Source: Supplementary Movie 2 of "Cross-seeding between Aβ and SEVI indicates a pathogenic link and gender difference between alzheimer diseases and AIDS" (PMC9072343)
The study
The authors test whether SEVI, a peptide fragment of prostatic acid phosphatase found in human semen, interacts with amyloid-β (Aβ), using in vitro aggregation assays, cultured neuroblastoma cells and C. elegans.

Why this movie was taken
It belongs to the motility (paralysis) assay. All worms are age-synchronised transgenic C. elegans GMC101, which express human Aβ1-42 in body wall muscle after a shift from 20 to 25 °C. Four circular views, by label: top left, 20 °C, untreated (Aβ expression not expected); top right, 25 °C, untreated; bottom left, 25 °C with 5 µM SEVI; bottom right, 25 °C with 20 µM SEVI. SEVI was given on the plate. Representative worms from day 9 were moved to agar for filming (three per plate, according to the methods). No fluorescent marker is described for this movie; label colours only identify groups. Playback speed, frame interval and scale are not given. Scoring used touch with a platinum wire; whether touches are filmed is not stated.

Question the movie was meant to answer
How do posture and movement on agar compare among the four groups?

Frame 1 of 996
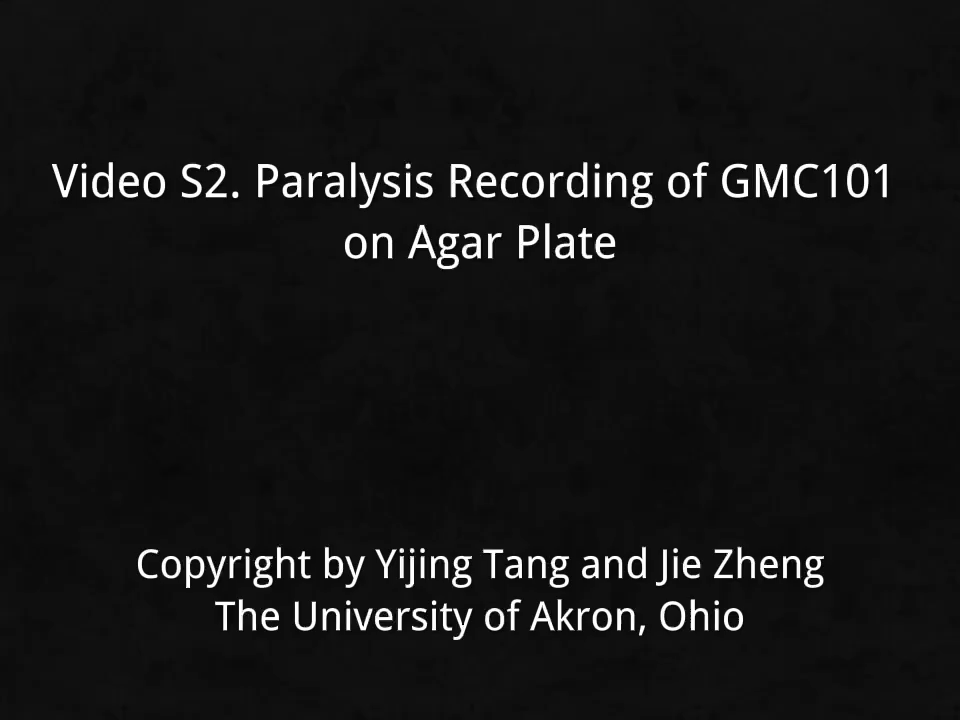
The system is the crawling machinery of adult *C. elegans*. In this animal, 95 body wall muscle cells lie in four bands along the body. Cholinergic motor neurons contract the muscle on one side while GABAergic neurons relax the opposite side, and alternating dorsal and ventral bends travel along the worm. Pressed against agar, these bends push it along a sinuous track.

GMC101 puts human Aβ1-42 into those same muscle cells. In earlier work with this strain, a shift from 20 to 25 °C led to Aβ aggregation and progressive paralysis, probably because the peptide damages contraction, energy supply or protein quality control in the muscle while leaving much of the nervous system intact. The 20 °C group therefore serves as the mobile reference and the untreated 25 °C group as the Aβ-challenged one. The two SEVI doses ask whether an added amyloid peptide worsens, relieves or does not alter that muscle failure. Posture and movement report muscle function, not aggregation itself, and by day 9 ageing may also slow the worms.

The frame holds only the title card, naming a paralysis recording of GMC101 on agar. No worm is visible yet, so the state of each group is still unknown.

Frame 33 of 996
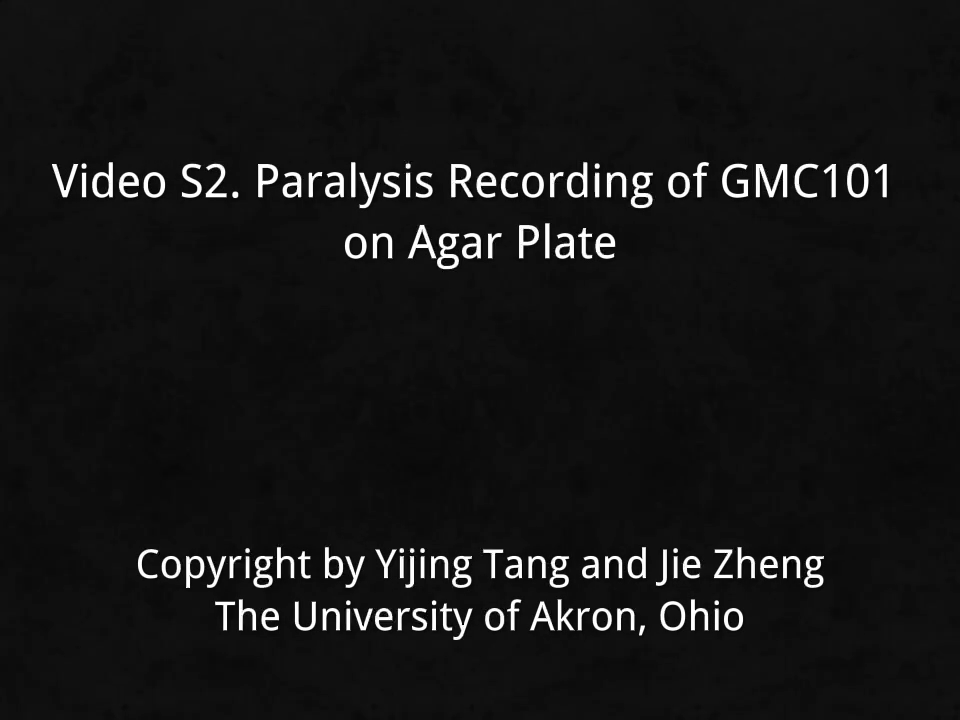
No worm has come into view through frame 33; the title card is still up, so this interval says nothing yet about how the muscle of any group is performing, and the absence of movement here must not be read as paralysis.

When the animals appear, posture and movement will need to be judged separately. A worm whose body wall muscle still works should pass bends along its whole length and change position. In other work with muscle Aβ strains, paralysed worms often keep moving the head or pharynx while the trunk stays still, so a stationary body with a moving nose would point to failing trunk muscle rather than death. A worm that simply rests could look the same without a touch test, and with about three animals per group, differences will be illustrative rather than statistical.

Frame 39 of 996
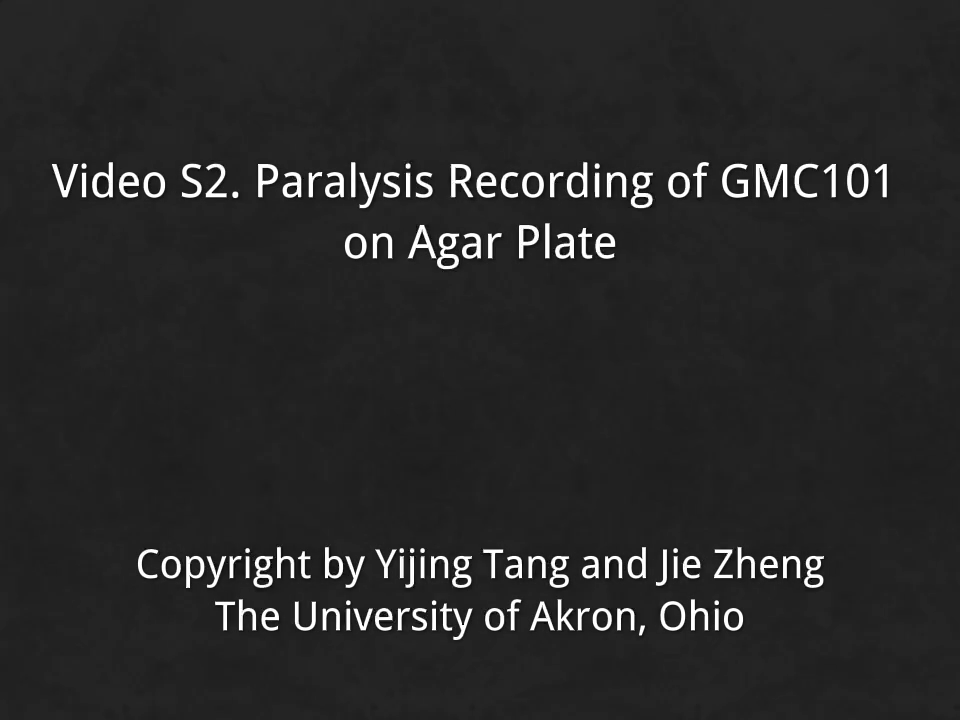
The worms of all four groups remain out of view at frame 39, so the muscle system has given no new evidence. Only the title card is showing, and its slight brightening is a video transition that carries no information about Aβ, SEVI or movement. The comparison of posture and crawling among the groups has therefore not yet begun, and the expectations set out earlier are neither supported nor weakened.

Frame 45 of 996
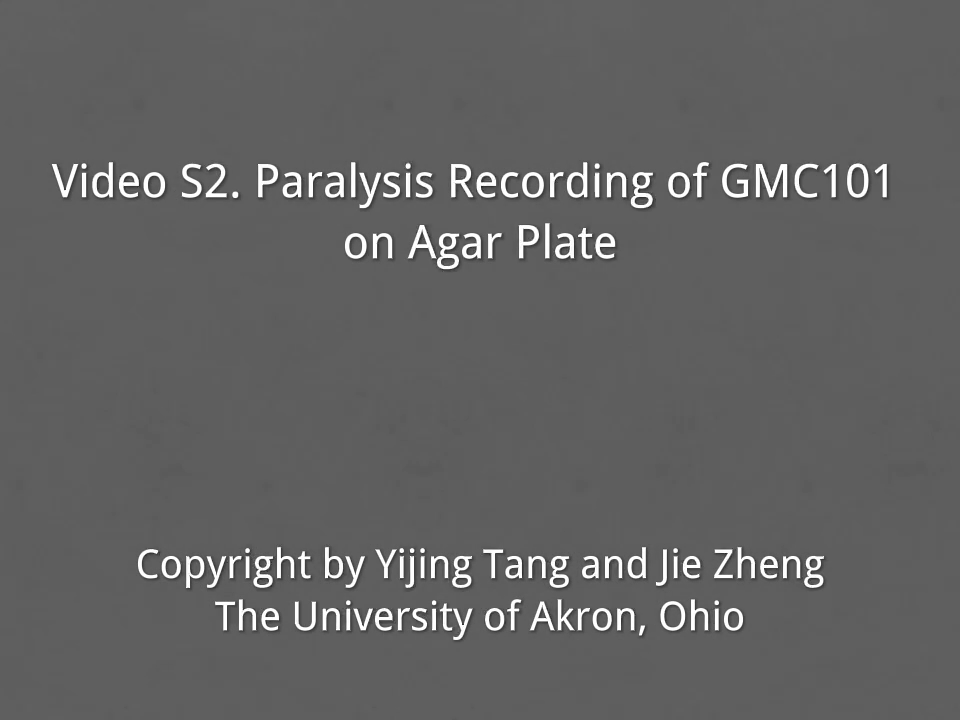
No worm from any of the four groups can be seen yet at frame 45, so the body wall muscle has still given no evidence about Aβ or SEVI. The title card is still on screen and its background keeps brightening as part of the video transition. The faint smudges in that background have no worm-like outline and do not move as an animal would, so they should not be taken for still or paralysed worms. The comparison of posture and crawling among the groups has to wait until the animals appear.

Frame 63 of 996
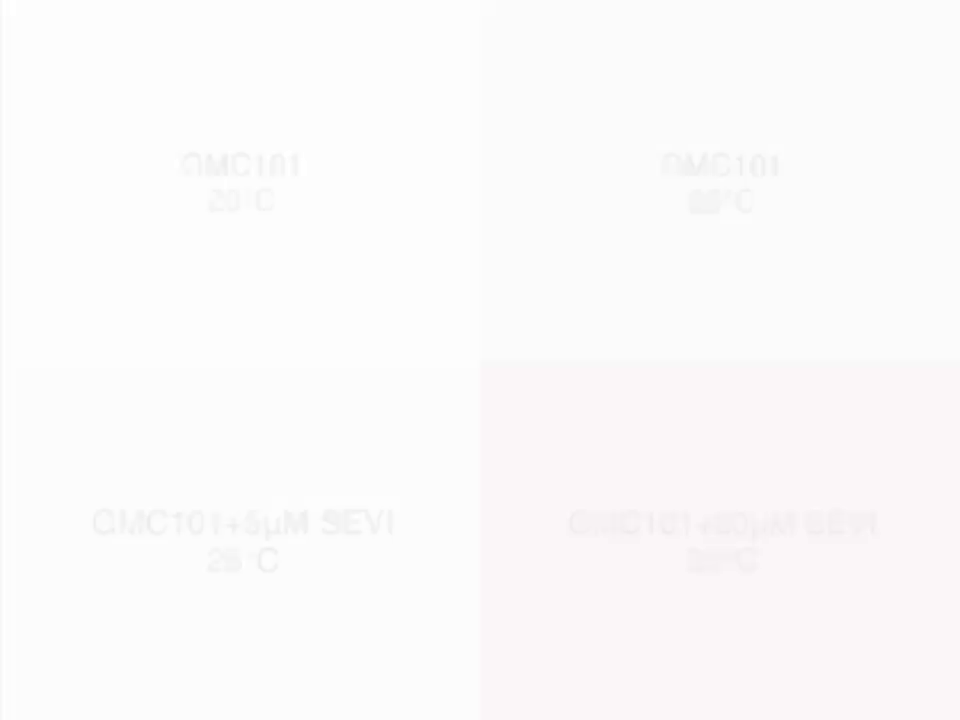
The worms of the four groups are still not visible at frame 63, so their body wall muscle has yet to show whether it can bend the body. What has arrived is the layout of the comparison: faint labels are fading in for GMC101 at 20 °C, GMC101 at 25 °C, and the 5 and 20 µM SEVI groups, in the positions given in the background, though the temperature and dose digits are barely legible here.

This layout sets which contrasts can be read. The two untreated groups differ in temperature, and so in expected Aβ load, but warmth by itself also speeds ageing in *C. elegans*, so any loss of movement between them would not be due to Aβ beyond doubt. The SEVI groups are best judged against the untreated 25 °C worms, which share both the warmth and the Aβ challenge. The tint over the 20 µM group carries no biological signal.

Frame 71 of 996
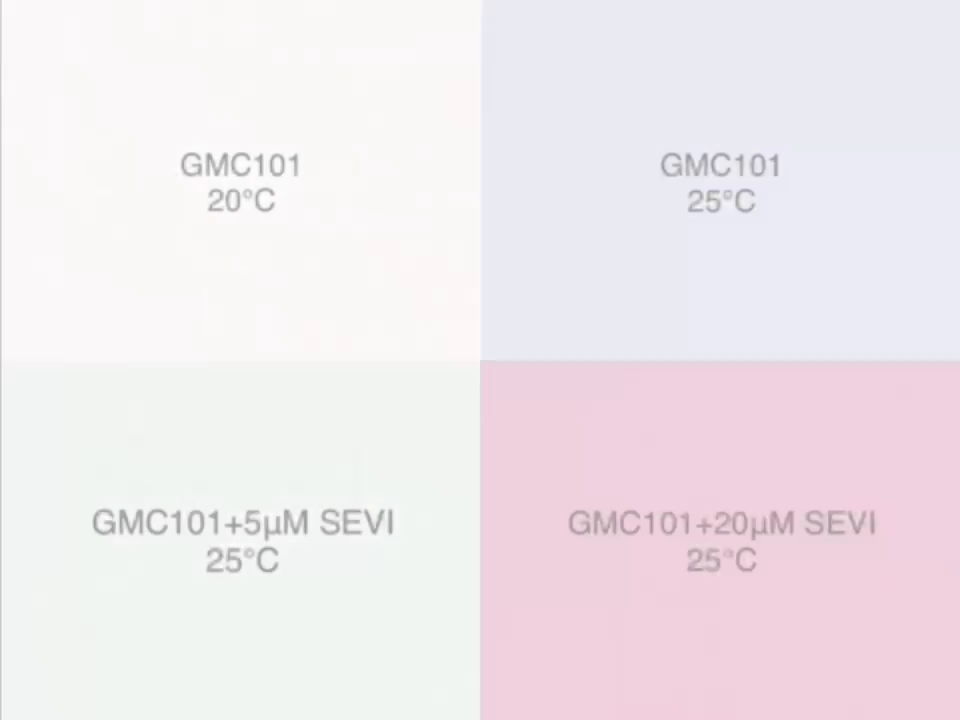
The worms of all four groups are still out of view at frame 71, so their body wall muscle has yet to show any bending or crawling. The labels are now legible and confirm one untreated group at 20 °C and three at 25 °C, without SEVI or with 5 or 20 µM. The background tints that have strengthened behind them only identify groups and report nothing about Aβ.

The readable layout also shows what is missing: no group receives SEVI at 20 °C, and no worms without the Aβ transgene are kept at 25 °C. If the SEVI worms move differently from the untreated 25 °C worms, this movie alone could not tell an interaction with Aβ from an effect of SEVI on feeding, general health or muscle. SEVI given on the plate would probably have to be swallowed first, and whether it reaches muscle cannot be judged from movement.

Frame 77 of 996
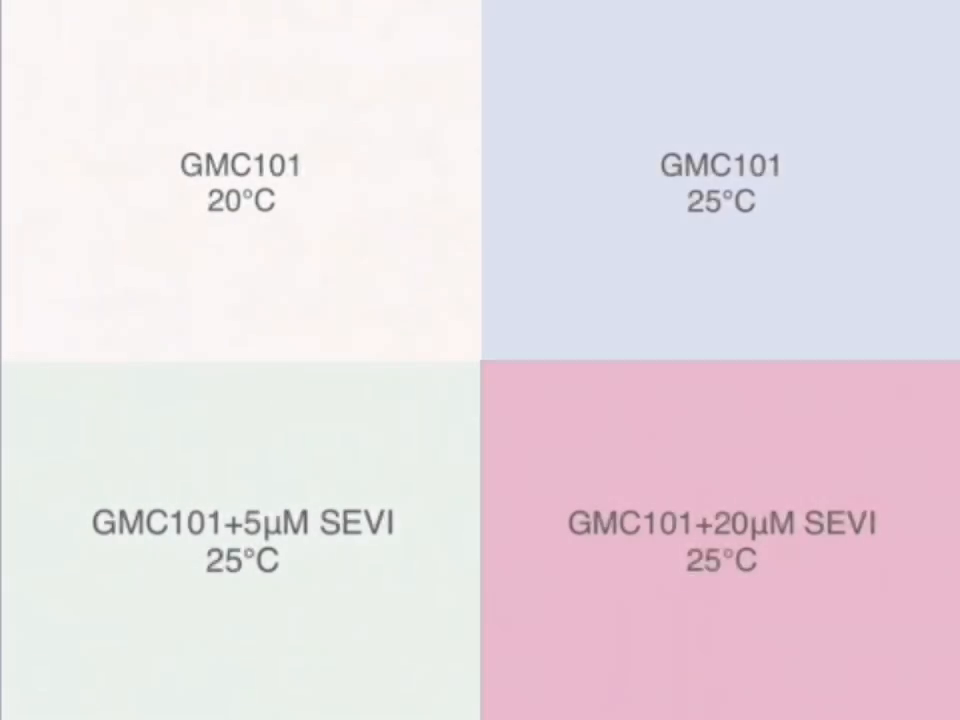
The worms of all four groups are still hidden at frame 77, so nothing has been learned about how well their body wall muscle bends and propels them. Only the group labels and their backgrounds have grown stronger, which is the same video transition as before and says nothing about Aβ load, SEVI dose or paralysis. No worm-shaped outline shows through in any group, and the faint mottling in the backgrounds is a compression effect rather than animals or tracks on agar. The comparison of posture and crawling has not begun, and the expectation that the 20 °C worms will be more mobile than the untreated 25 °C worms remains untested.

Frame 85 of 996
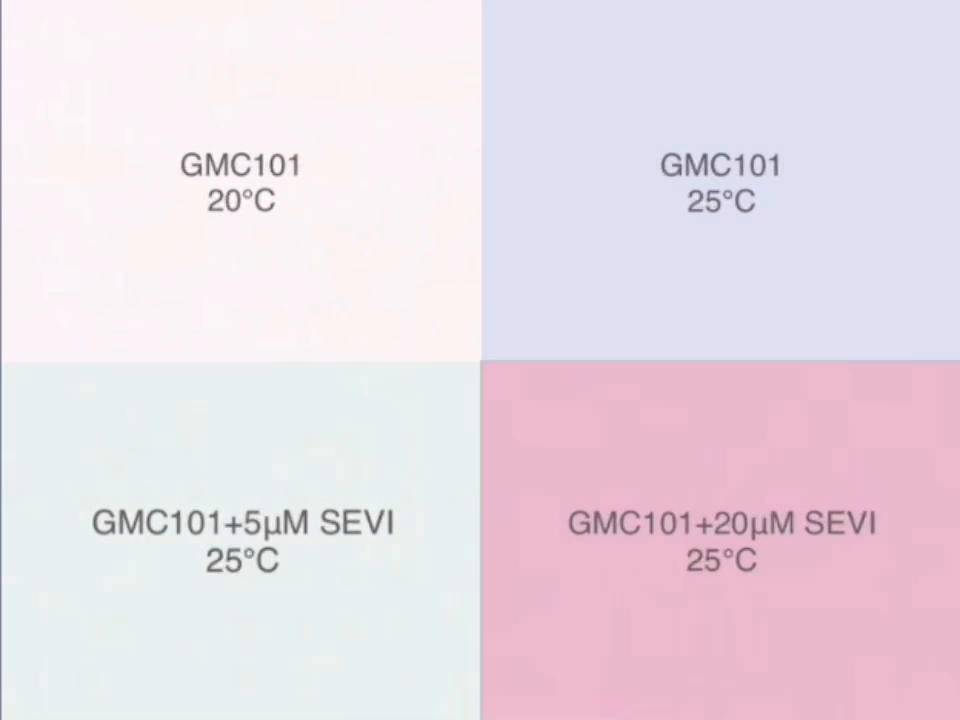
The worms of all four groups are still unseen at frame 85, so this interval adds nothing about how well their body wall muscle bends or propels them. Only the group labels on their backgrounds are shown, and the small shifts in tint, with blocky patches that have no worm outline, are a video effect that says nothing about Aβ, SEVI or paralysis. The comparison between the 20 °C worms and the three 25 °C groups therefore remains untested, and no earlier note needs correcting.

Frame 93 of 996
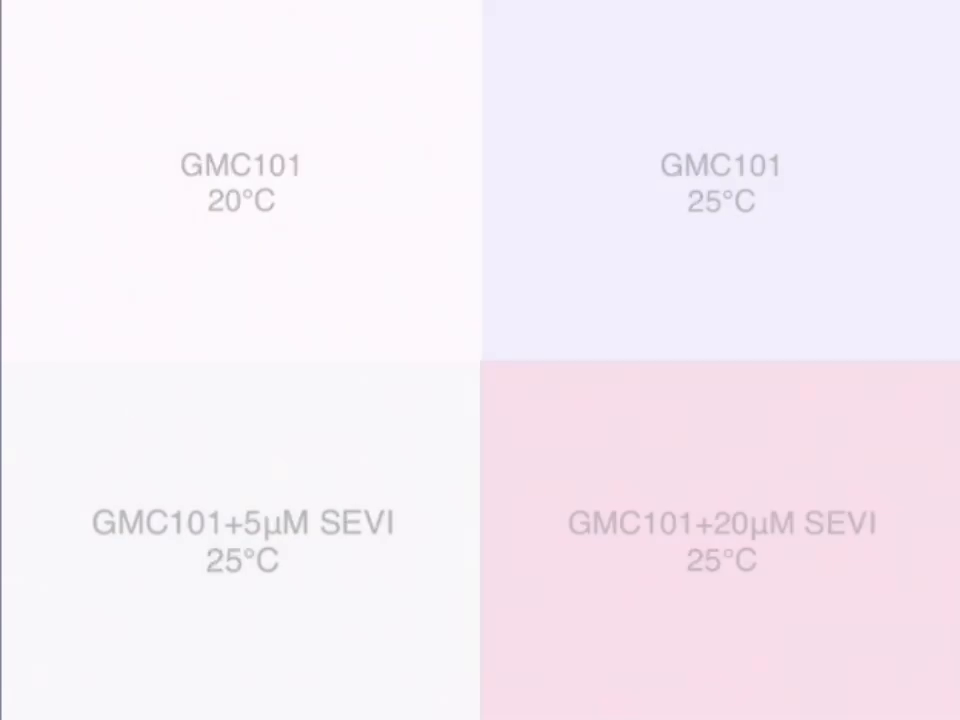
The worms of all four groups have still not appeared at frame 93, so their body wall muscle has yet to show whether it can bend or propel them. The group labels and their backgrounds are now fading together, an editing transition that probably leads into the recordings and reports no change in Aβ, SEVI or movement.

When the animals do appear, they will show only an endpoint: worms filmed around day 9 reveal how much muscle function remains, not when it was lost. A group that reached paralysis early and one that reached it late could look alike by then, so similar stillness among the 25 °C groups would not rule out a SEVI effect on the rate of decline.

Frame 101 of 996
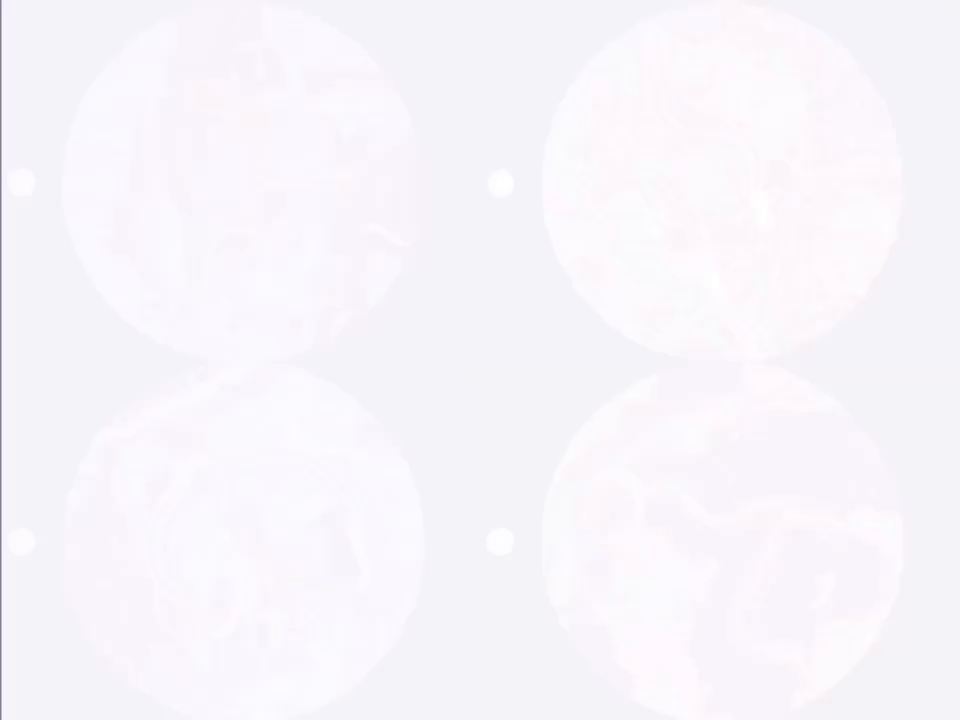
The four groups of worms are probably just coming into view on their agar, but their body wall muscle cannot be judged yet. By frame 101 the labels have given way to four very faint circular views, arranged as the labels were.

Short pale curved streaks in the 20 °C and 5 µM SEVI views, and a small bright spot in the untreated 25 °C view, could be parts of worms. The long winding bands in the 20 µM SEVI view could equally be grooves left by crawling, edges of a bacterial lawn or uneven agar. If they prove to be tracks, they would record earlier movement by some worm, not present muscle function. At this contrast, video compression also blurs any body outline, so neither posture nor paralysis can be assigned to any group, and no movement has been shown.

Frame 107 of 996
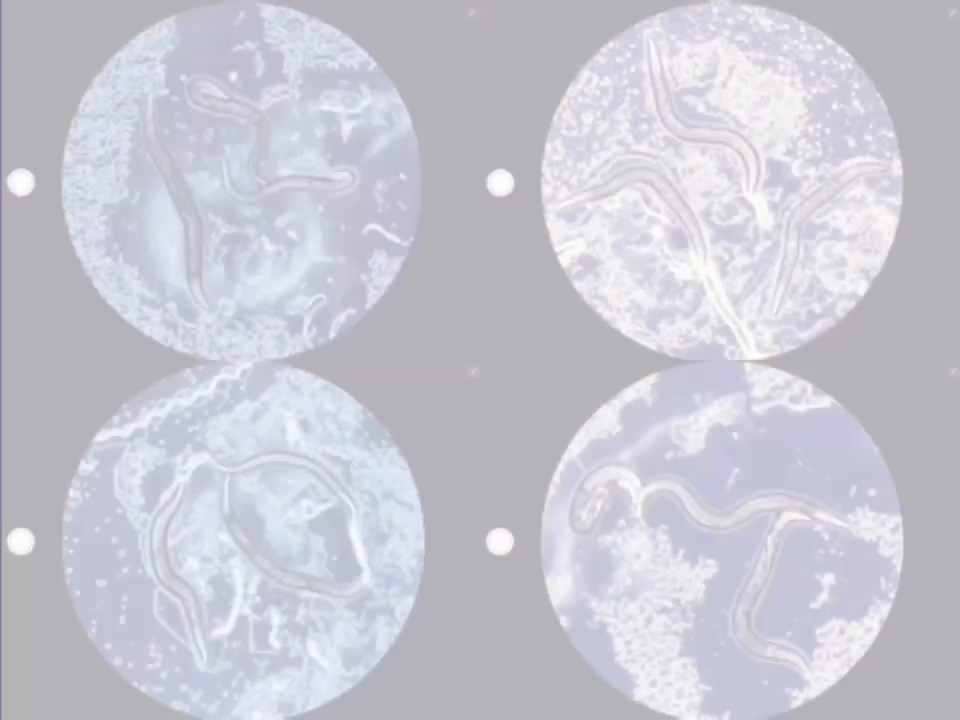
Adult worms of all four groups are now visible, and the body wall muscle in each holds the trunk in a curve, but posture alone does not show whether that muscle can still drive crawling. The 20 °C view holds one nearly straight worm and, beside it, a sharply bent form with a slender free end. The three untreated 25 °C worms lie in shallower arcs or a loose S among clumps that are probably bacteria. With 5 µM SEVI a gently curved worm lies beside a wide loop, which is about twice as long and may be two worms with their ends close together; with 20 µM the bodies are hooked and sinuous.

Deep bends fit alternating dorsal and ventral contraction, but a paralysed worm can also stay fixed in a bend. A scalloped band beside the 5 µM worms is probably a crawling track, from an unknown worm and time. The winding bands noted earlier at 20 µM largely match worm bodies, not tracks. The views are still fading in, so no movement can be judged.

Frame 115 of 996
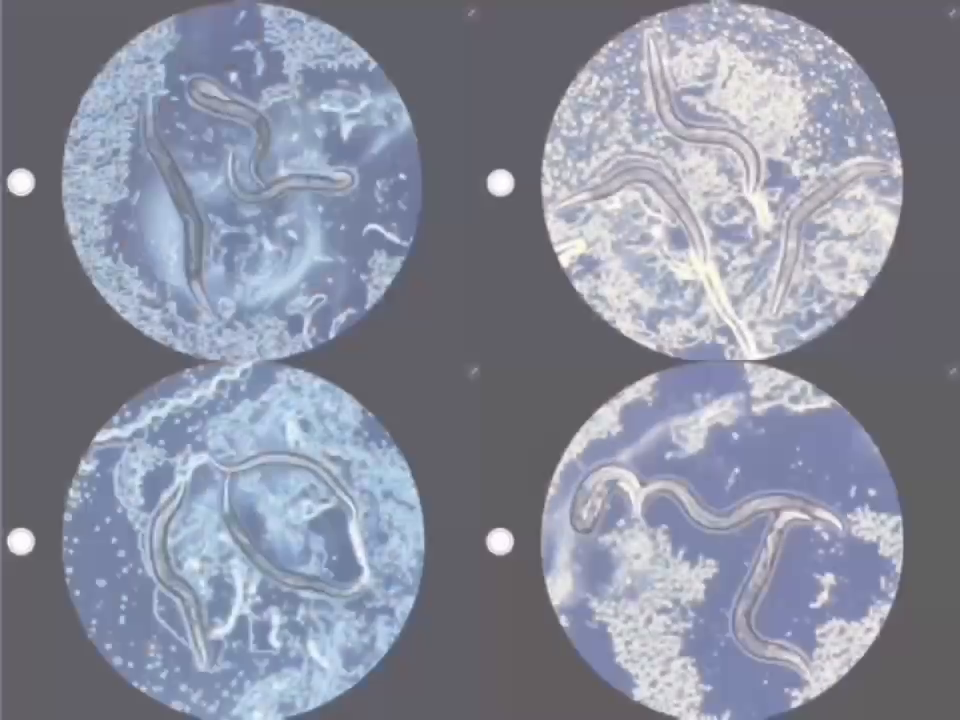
The 20 °C worms give a first hint of active muscle. In the sharply bent form, the slender free end swings a little toward the trunk beside it over these eight frames, while marks on the agar next to it stay in place, so the fade alone cannot explain the shift. Because this end belongs to a body separate from the trunk it approaches, the form is probably two worms in contact. Body wall muscle near the free end is the likely cause, since nothing touches it to push it.

The trunks of the three 25 °C groups keep the same curves and contacts. With so short an interval and no known frame rate, their stillness cannot separate paralysis from rest or slow crawling. The loop with 5 µM SEVI, with two bodies meeting near their ends, would fit three worms per plate. Where worms touch, any later shift could be one animal pushing another, so active movement is best judged from bends travelling along a single trunk.

